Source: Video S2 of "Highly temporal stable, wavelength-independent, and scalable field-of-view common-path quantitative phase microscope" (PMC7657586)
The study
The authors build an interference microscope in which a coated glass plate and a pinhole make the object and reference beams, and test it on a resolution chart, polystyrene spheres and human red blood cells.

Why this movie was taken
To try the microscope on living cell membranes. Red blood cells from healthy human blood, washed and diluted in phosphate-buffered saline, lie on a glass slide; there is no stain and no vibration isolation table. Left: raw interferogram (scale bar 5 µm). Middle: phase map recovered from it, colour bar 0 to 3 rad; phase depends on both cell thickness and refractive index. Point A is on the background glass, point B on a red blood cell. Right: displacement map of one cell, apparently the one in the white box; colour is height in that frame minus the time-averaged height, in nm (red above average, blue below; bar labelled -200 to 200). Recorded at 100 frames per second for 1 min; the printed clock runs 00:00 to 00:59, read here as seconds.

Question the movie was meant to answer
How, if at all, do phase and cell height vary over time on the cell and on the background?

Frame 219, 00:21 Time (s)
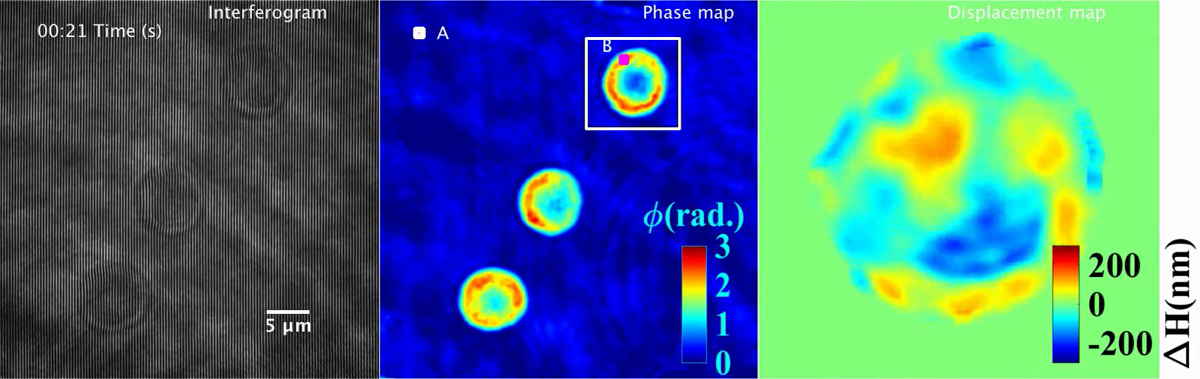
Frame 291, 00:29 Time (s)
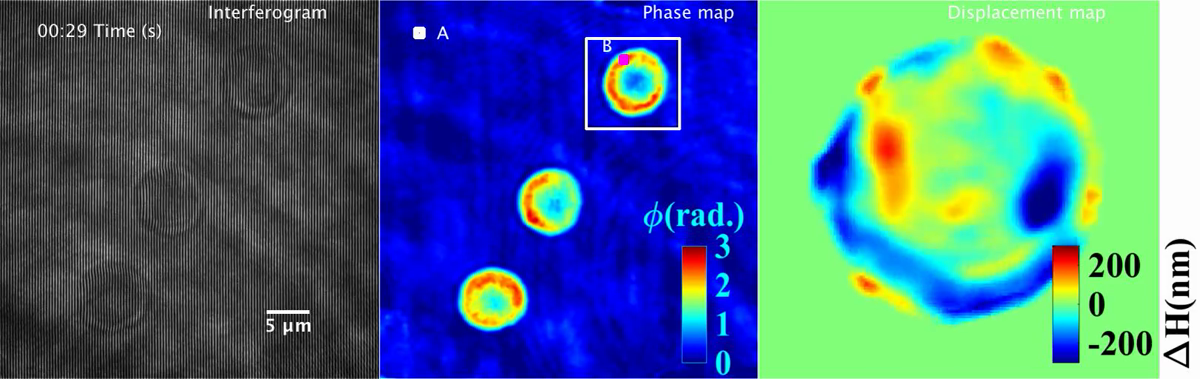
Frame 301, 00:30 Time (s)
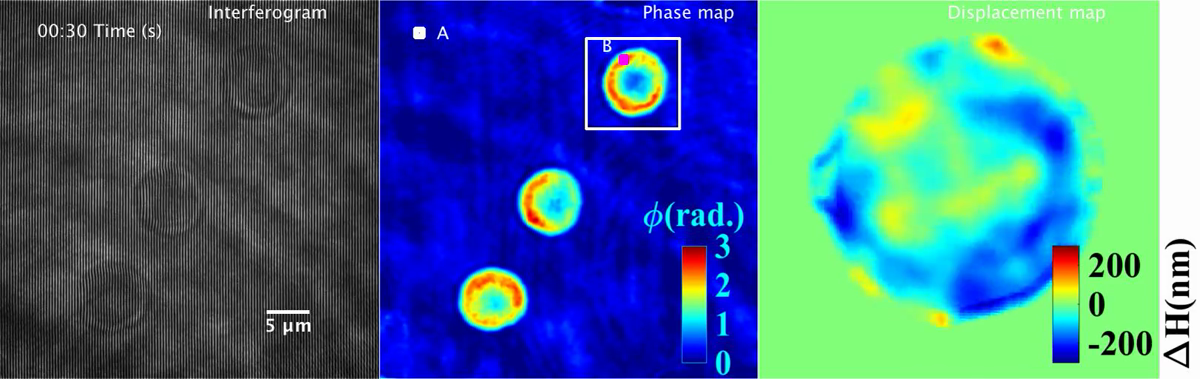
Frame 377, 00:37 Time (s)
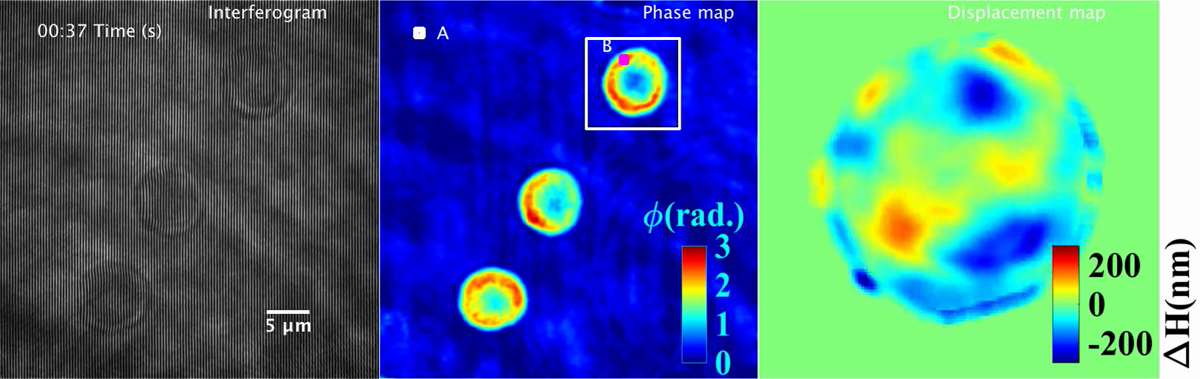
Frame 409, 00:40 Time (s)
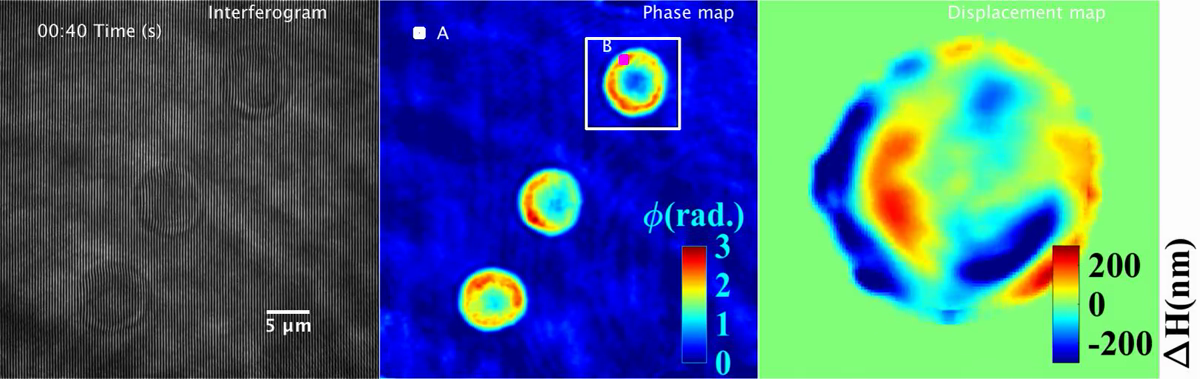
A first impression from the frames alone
One rim sector switches thick to thin, back to thick and thin again while the disc outline hardly moves. Seen in frames: this sector is above its mean through almost all of the first 19 s. It is low at 21-22 s (frames 219, 223), strongly high at 34-35 s (frames 342, 359) and deeply low at 37 s (frame 376). My earlier notes measured swings of over 400 nm, matching falls of about 0.25-0.3 rad in phase, and an outline shift of only 10-20 nm at these times. Established: ordinary flicker is tens of nanometres and relaxes quickly, so a swing this large that persists for seconds is not typical flicker. Inference: the rim may hop between preferred shapes set by the skeleton, or a glass contact may pin and release membrane. A rigid slide is too small to explain it. A local optical drift is less likely because the adjacent glass stays steadier.

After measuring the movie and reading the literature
One rim sector's optical thickness swings for seconds
In 1 of 3 red blood cells, one part of the thick rim lost about a tenth of its optical thickness within about a second, regained it for about two seconds some 15 seconds later and lost it again, while the outline moved by only tens of nanometres; the cause is untested.

First, what went against this finding. If thickness simply moved from one part of the cell to another, the rest of the cell should gain when the sector loses. It does not: fast changes show no compensation, and slow ones go the same way as the sector, though that result depends on the background chosen. A test for two preferred levels also fails once a straight trend is removed. Fixed cells, a rigid object and contact imaging are not available.

What is seen is still clear. Resting red cells usually shimmer by tens of nanometres. In 1 of the 3 cells here, the lower-right rim stays above its mean for 19 s, drops within about a second, is high again from 34 to 36 s, and drops by 37 s. There is also a brief return near 25.6 s and a partial one near 48 s.

It is not a display effect. The phase panel follows the displacement map at 0.97 after subtracting adjacent glass. The sector moves up to 211 mrad in two seconds; none of 274 glass patches moves more than 83 mrad. The rim crest falls from 2.55 to 2.34 rad with the outer edge nearly fixed. Shift, rotation, focus and offset fitted to the rest of the cell do not reproduce the 34-37 s swing, although their small prediction correlates with it.

The slow part is weaker evidence. Glass elsewhere drifts by up to 244 mrad over the minute, and several patches follow the sector inversely in the raw record. All three cells have some sectors beyond that limit: 3 of 9, 4 of 12 and 1 of 12. In the middle cell one half of the rim rises as the other falls, with different timing. Absolute nanometres may be 1.4 to 1.7 times too large (a check against).

I infer a lopsided change of shape or a slight rocking of a loosely resting cell, and cannot separate them. A small whole-cell edge shift that partly follows the sector fits rocking. Hopping between states is possible but not shown, and pinning is untested.

The paper shows one map with this sector high and quotes 47 nm at one point on the opposite rim. The nearest opened work finds large-scale modes dominant, with single cells favouring one orientation. What is left as new is one cell's seconds-long level and quick reversal. One quoted point does not represent this cell.

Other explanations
- Hopping between preferred shapes, or pinning and release at the glass: about 0.08. For: the full record has two humps (BIC gain 224; 0 of 400 surrogates); frames 200-600 beat surrogates at 2-4%, frames 190-400 at about 5%. Against: after removing a straight trend the humps vanish (BIC gain -12, surrogate share 46%); trending sectors of the middle cell also show two humps (BIC gain up to 105) without switching; only 3 major crossings. Pinning is untested.
- Rocking of a loosely resting or cup-shaped cell: about 0.2. It would give lopsided change and small edge shifts, and it need not look mass-balanced once focus is affected (inference). The edge shift that follows S fits it.
- Rigid slide, rotation or focus change as the main cause: about 0.1. For: fitted on the rest of the cell these explain 42% of variance there and their sector prediction correlates 0.65 with S; a rim-only rotation fit that includes the sector correlates -0.79. Against: the sector prediction has SD only 43 nm and leaves 139 nm; the 34-37 s swing stays whole (+185 to -136 nm).
- Optical or speckle drift: about 0.2 for the slow trend, about 0.05 for the fast falls. Slow glass drift reaches 244 mrad; fast glass moves reach 83 mrad. The cells' edge shifts are weakly related to each other (|r| at most 0.38).
- Ordinary flicker: fits the fast part (high-pass SD 81 nm, decay about 0.9 s) but is not a typical account of levels lasting seconds.

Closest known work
- Nearest: PMC3416845 (opened). Holographic phase imaging of resting red cells, 198 cells: long-wavelength modes dominate, some single cells keep unequal paired modes, attributed by the authors to asymmetric shape or attachment; fixed cells lose the modes. Same: one large-scale mode dominates one cell. Left as new: a sector level that holds for seconds and reverses in about 1 s, in 1 cell; not found in the passages I read.
- PMC4600712 (opened): rim 50-74 nm, larger than centre, non-Gaussian rim with ATP; relaxation about 0.1 s in ATP-depleted cells. Differs: point measurements, smaller amplitude.
- PMC12256860 (opened in passages): outline flicker of about ±50 nm with active kicks. Differs: lateral and smaller.
- PMC5430658 (search result only): phase imaging of flicker in diabetes.

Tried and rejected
- Material moving to the opposite rim: dropped from the main claim. The fast band shows no compensation, and the raw record goes the wrong way.
- Ridge displacement alone: a blue crescent often sits inside a red outer rim, but the sector's radial integral also falls and follows S at r 0.91.
- A whole-cell phase error as the source: subtracting the cell mean leaves the sector signal (r 0.98). However, the mean displacement does co-vary with S (r 0.80), and so does the rest of the cell in the raw phase, so a slow shared part is not excluded.
- Rotation or slide: the sector-excluded fit does not reproduce the swings, though it correlates at 0.65.
- Repeated frames: none in the displacement panel.
- Phase from the interferogram panel: not attempted; compression leaves it nearly frozen.
- First pass at the other cells used wrong radii and mistook the colour bar for a cell; replaced by checks. A check crashed and was rerun as a check.

